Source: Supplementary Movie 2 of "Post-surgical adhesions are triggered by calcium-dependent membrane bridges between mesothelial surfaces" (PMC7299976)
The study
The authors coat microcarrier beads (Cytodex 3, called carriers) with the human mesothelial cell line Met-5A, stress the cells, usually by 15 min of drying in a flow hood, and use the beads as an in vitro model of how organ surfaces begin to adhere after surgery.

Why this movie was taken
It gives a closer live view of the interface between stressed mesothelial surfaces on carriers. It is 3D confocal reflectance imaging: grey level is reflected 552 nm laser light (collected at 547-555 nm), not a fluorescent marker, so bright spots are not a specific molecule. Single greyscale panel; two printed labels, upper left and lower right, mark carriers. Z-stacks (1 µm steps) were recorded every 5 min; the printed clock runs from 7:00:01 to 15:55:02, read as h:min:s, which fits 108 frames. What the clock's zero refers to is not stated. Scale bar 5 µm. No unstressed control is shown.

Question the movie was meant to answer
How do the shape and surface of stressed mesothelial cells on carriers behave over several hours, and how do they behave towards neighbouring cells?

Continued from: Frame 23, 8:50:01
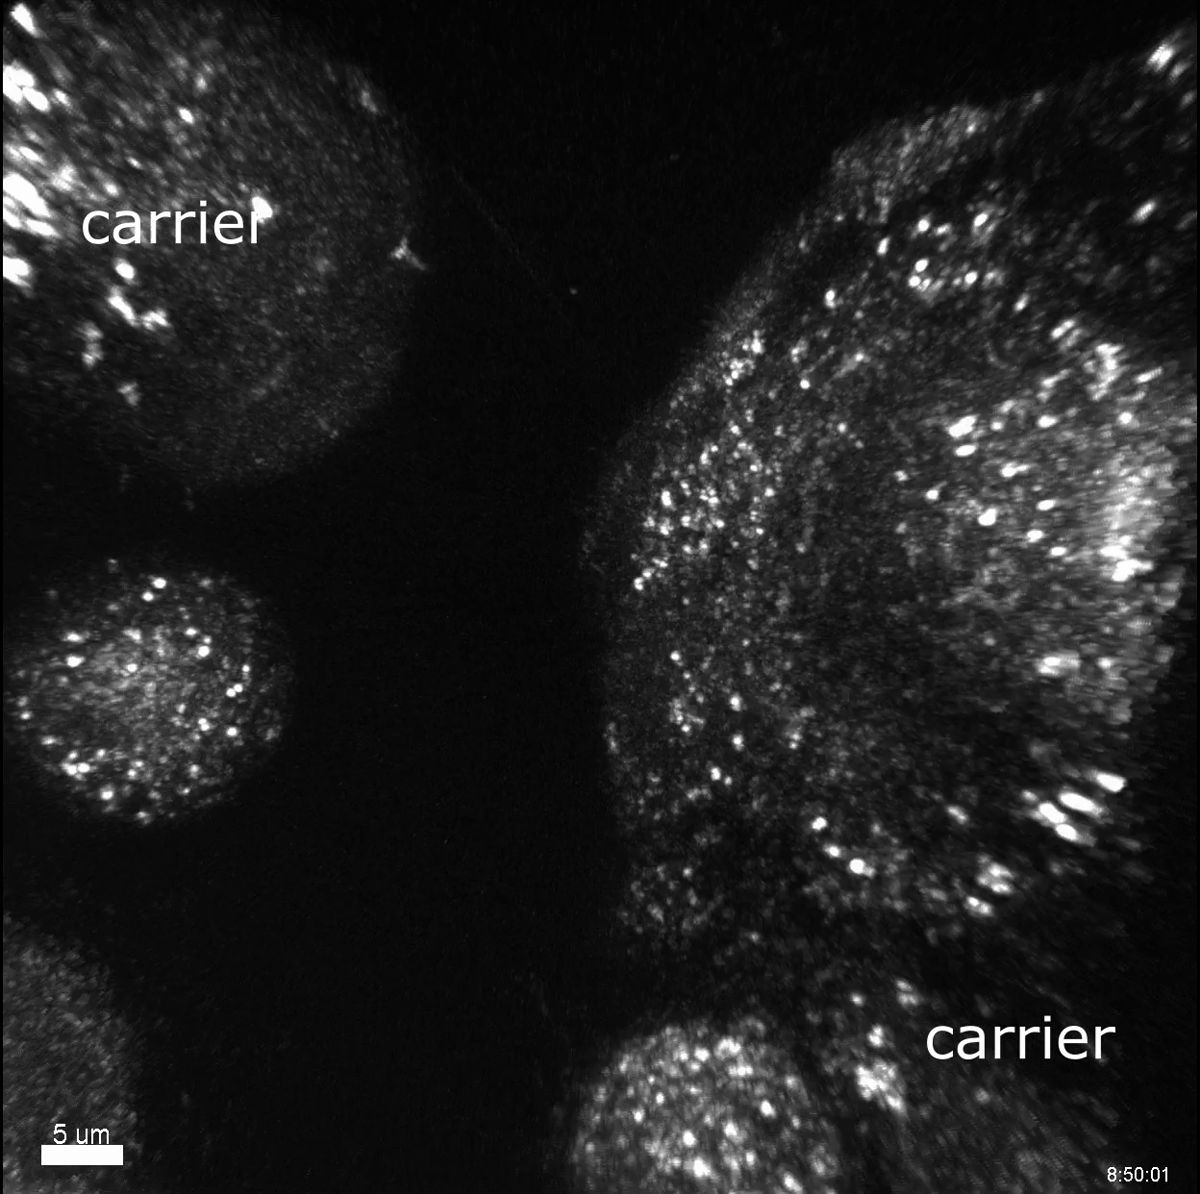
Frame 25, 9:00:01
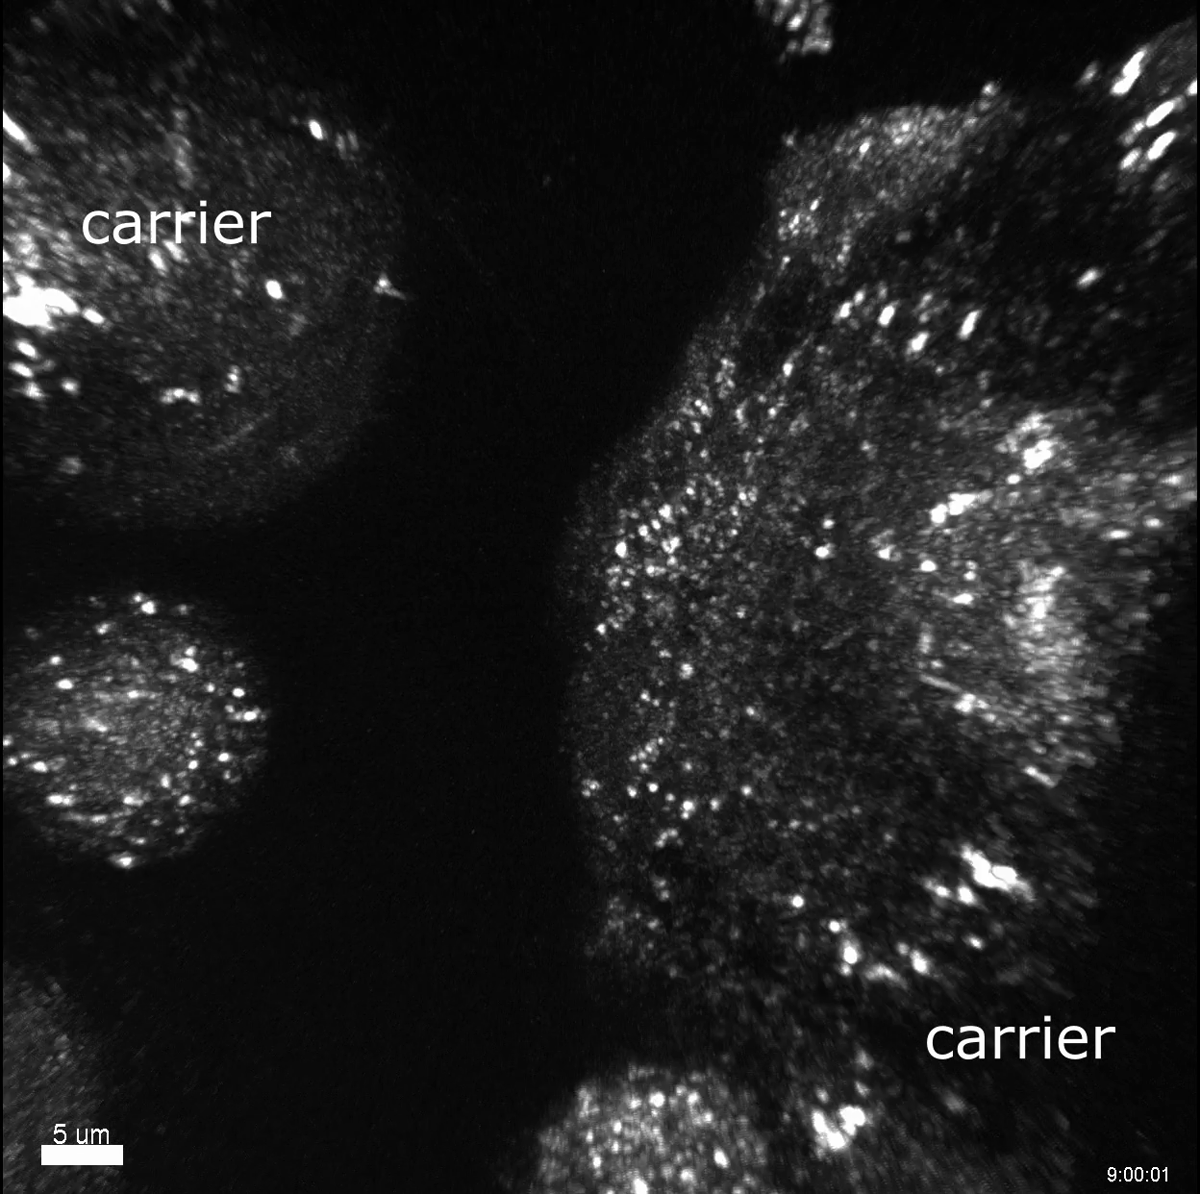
The mesothelial surfaces now move mainly together, so a shared drift of the beads explains most of this interval. The upper left cell, the detached rounded cell and the dome's rim all shift the same way by about 2.5-4 µm. The gap narrows by only about 1 µm and stays open. Granules deeper in the dome and upper left cell travel somewhat farther than the rims, which suits rotation with the beads, though organelle transport may add to it.

The dome's finely granular shoulder does more than follow: it pushes outward by roughly 3-4 µm relative to the dome, leaving a notch below it. This could be a growing lobe or a neighbouring cell turning into view.

The spike on the upper left cell moves with its rim, supporting attachment there. The fine thread has dimmed but can still be followed for about 13 µm. Its near end now meets the upper left cell's outline in projection, whereas its far end still stops about 6 µm short of the dome, so it has not bridged the gap. Another granular clump appears beyond the shoulder, perhaps debris. Short straight streaks near the dome's carrier-side flank may be membrane folds or filament bundles.

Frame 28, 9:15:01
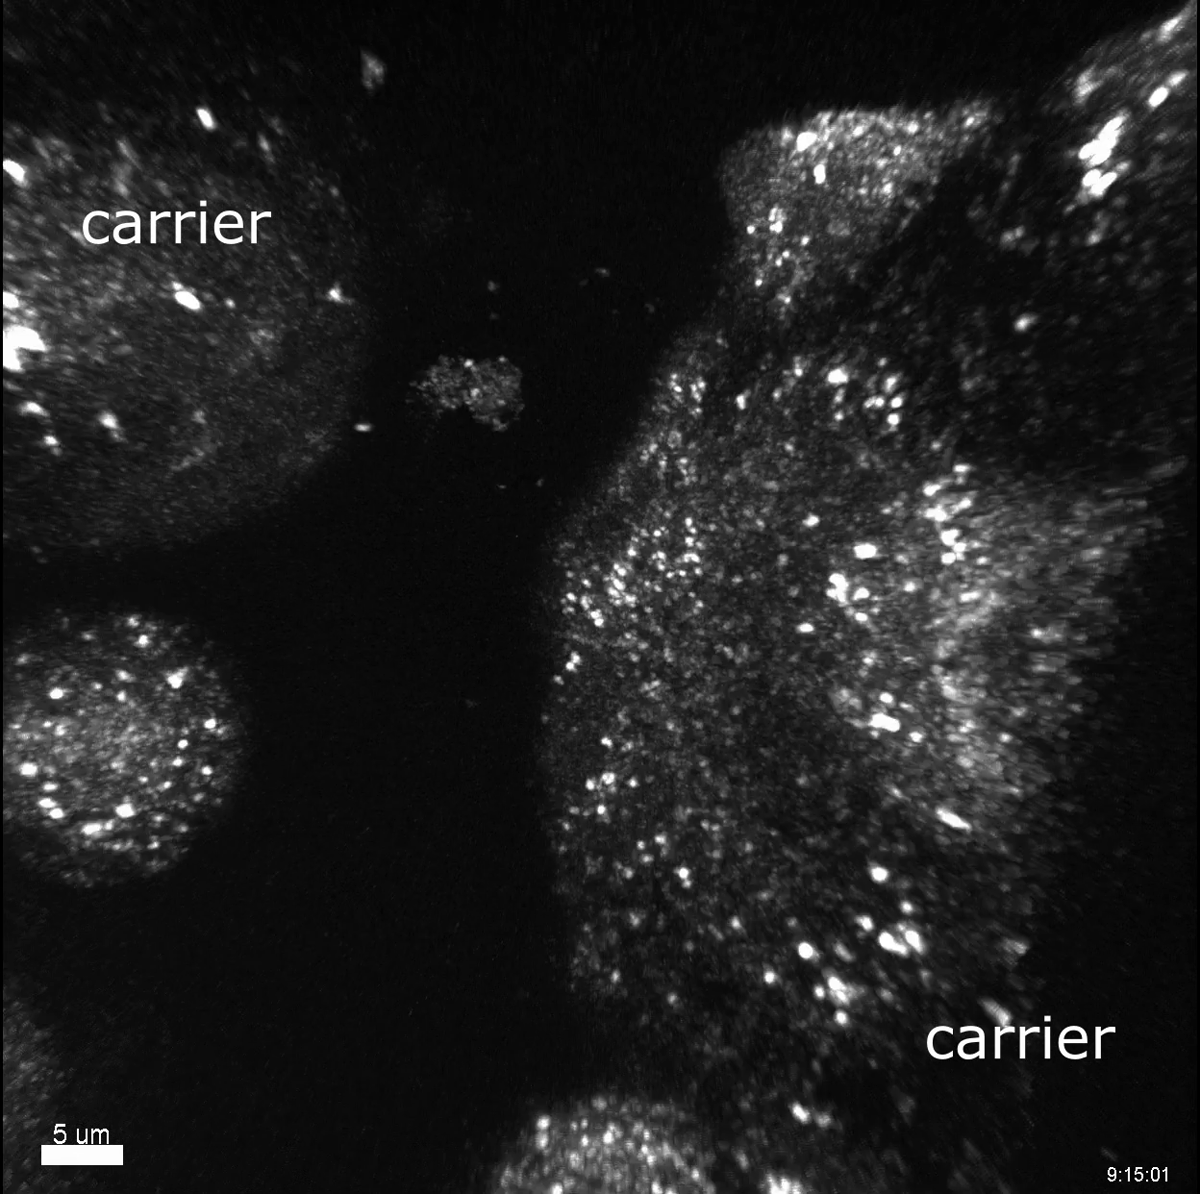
The stressed cells still make no visible contact, and new loose material is the main change between them. The two surfaces keep drifting together, by about 1-3 µm at their rims and mostly before 9:10, so the gap stays nearly constant. Bright granules inside the upper left cell again travel farther than its rim, which supports rotation with the bead.

A granular clump about 7 µm wide appears in the gap at 9:15, with several tiny specks around it. A similar patch overlay the upper left cell five minutes earlier; if it is the same object, it moved about 12 µm. That speed suits unattached membrane debris, perhaps from damaged cells, though the release was not seen.

The fine thread is still traceable at 9:05, then gone at 9:10 and 9:15. As it goes, a faint, soft patch appears beside the upper left cell, close to where the thread's near end had been. The thread may have been anchored on something at another depth that is now turning into view, but this is a guess from their positions.

The shoulder has become brighter and sharply bounded, with a dark wedge separating much of it from the dome. This favours a neighbouring cell turning into view, but a lobe remains possible. The short straight streaks did not persist, so they give little support for filament bundles. The rim spike remains.

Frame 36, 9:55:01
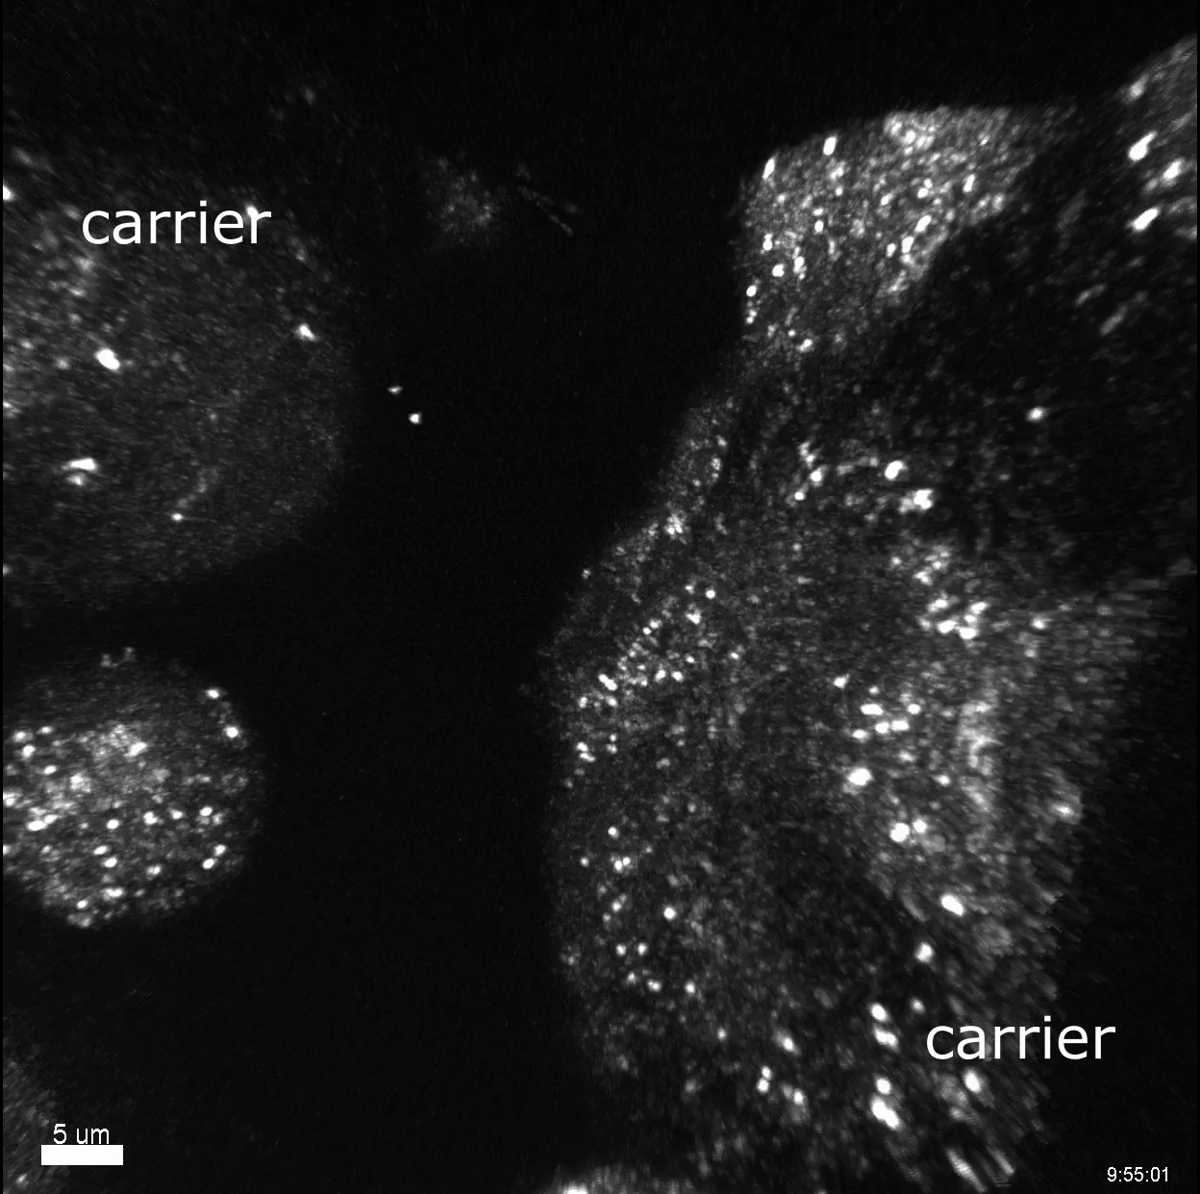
The opposing mesothelial surfaces still do not visibly adhere, but fine protrusions now appear on the cell at the dome's shoulder. Short hairs and a tuft stand off its rim at 9:45, and at 9:50 a straight spike about 3 µm long points into the gap; by 9:55 little of it remains. Such quick changes suit actin-supported filopodia, though tilting could hide a spike.

Most larger movement is again passive. The dome moves by about 5-6 µm, while the upper left cell and rounded cell shift about 3 µm in the same direction. The rounded cell no longer recedes, ending about 1 µm nearer the dome, but the gaps stay open. The shoulder broadens and shows more bright granules while the dark wedge persists, as expected if a neighbouring cell is turning into view. In the dome's flank, coarse granules gather into a compact cluster by 9:40 and later disperse, probably through organelle transport plus rotation.

The large clump leaves the gap by 9:20, supporting loose debris. The faint patch beside the upper left cell, present since 9:10, stays and brightens by 9:50, so it is more likely a bleb or the edge of another cell than drifting debris. Fine streaks lie just ahead of it at 9:55, and a tiny tuft stands on the rounded cell; both could be protrusions, but neither bridges a gap.

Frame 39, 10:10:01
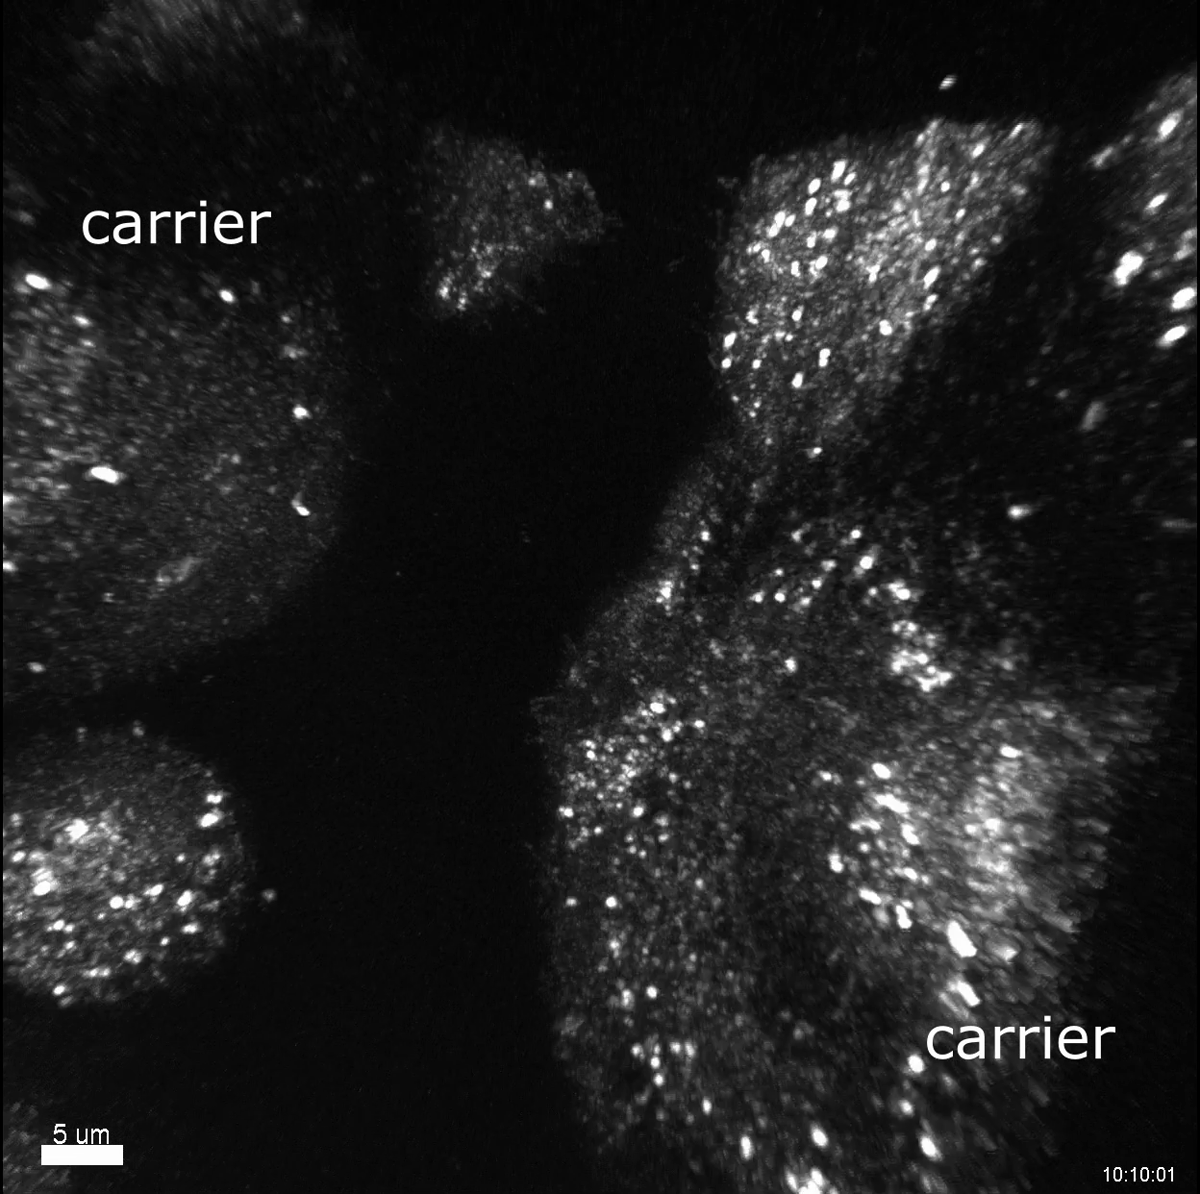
A second mesothelial cell is probably coming into the gap beside the upper left carrier, at the place of the faint patch first seen at 9:10. Over 15 minutes the patch grows steadily from about 4-5 µm across to a granular, wedge-shaped body about 11 µm wide. Its tip points toward the shoulder cell on the opposite carrier and ends about 6-7 µm short of it. The earlier fine streaks lay just ahead of this tip, and its margin is now finely fringed, so they may have been filopodia or microvilli. The earlier long thread also began near here, so it may have belonged to this cell rather than to its neighbour; that is a guess from position.

Rolling of the beads explains much of this: the upper left cell, rounded cell and dome all shift the same way by about 4-5 µm, some granules by 7 µm, and another faint cell surface appears beyond the upper left carrier. Active spreading of the wedge could add to it. The shoulder also exposes more of its length and carries short hairs and a tiny tuft facing the wedge, but no contact is visible. Granules in the gap come and go, as loose debris would.

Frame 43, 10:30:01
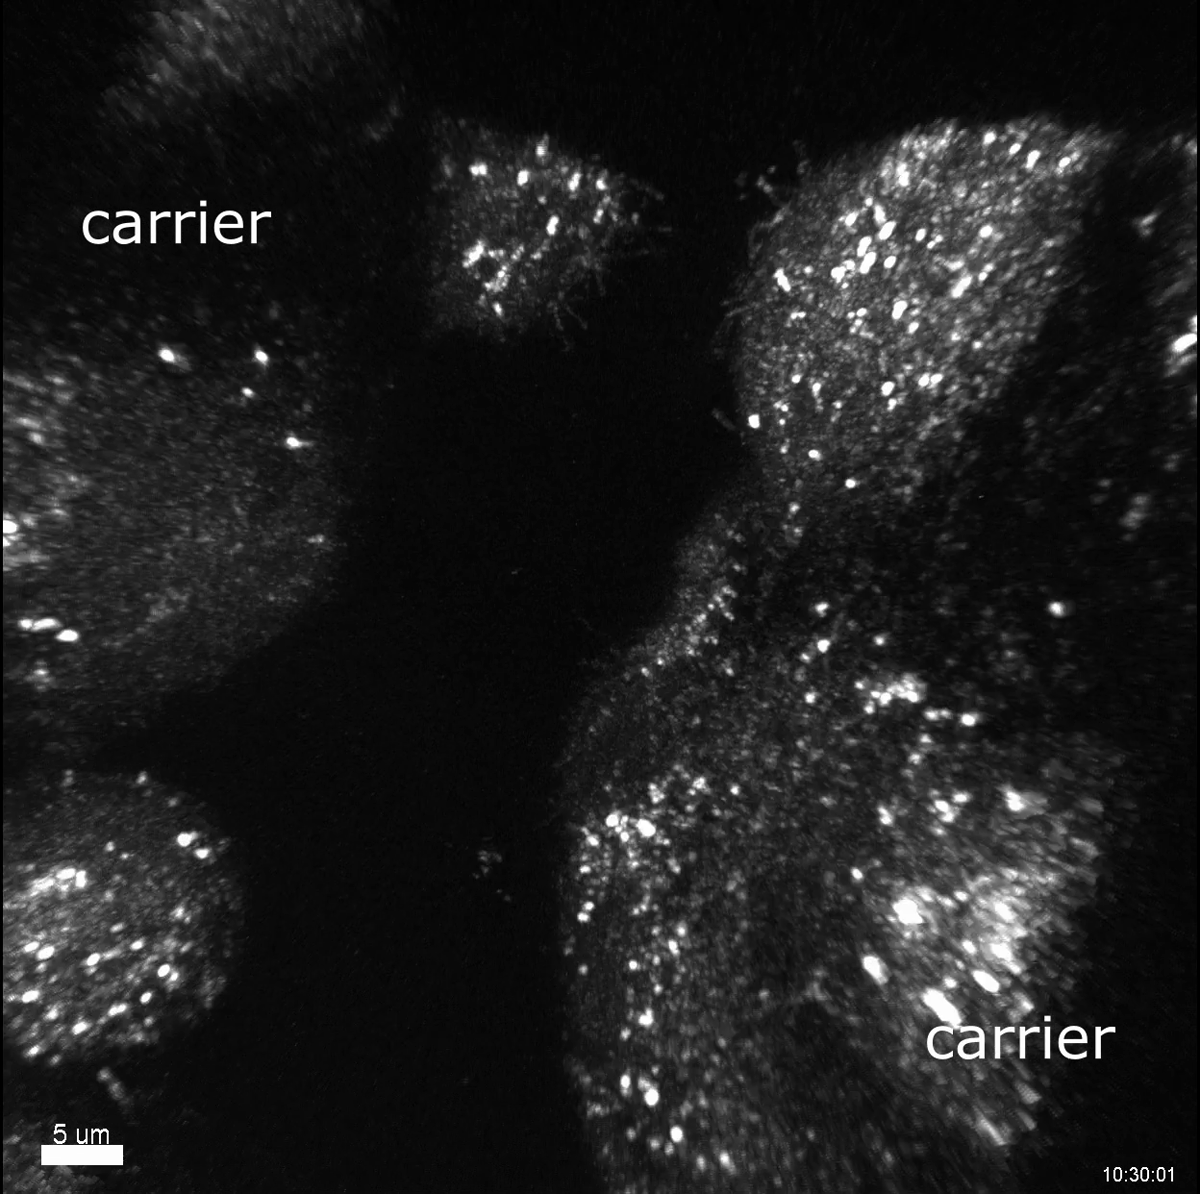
The two facing mesothelial cells now carry fine protrusions that reach into the gap between carriers, but none visibly spans it. The wedge cell's fringe becomes by 10:30 a set of separate hairs about 1-2 µm long along its tip and lower margin. The shoulder cell shows one or two spikes roughly 2-3 µm long at 10:20 and 10:25, then several short hairs and a granular tuft at 10:30. This supports the earlier filopodia-or-microvilli reading over debris. Their arrangement changes between stacks, as expected if actin-supported protrusions turn over, though tilting and focus could contribute. The cell bodies stay about 7 µm apart, with roughly 4 µm between the longest visible tips.

The dome, upper left cell and rounded cell drift together by about 2-5 µm, while the shoulder becomes more convex and the wedge gains bright granules. Continued bead rotation probably exposes more of both cells; active bulging or organelle transport may add to it. Small clumps still come and go in the gap, probably debris.

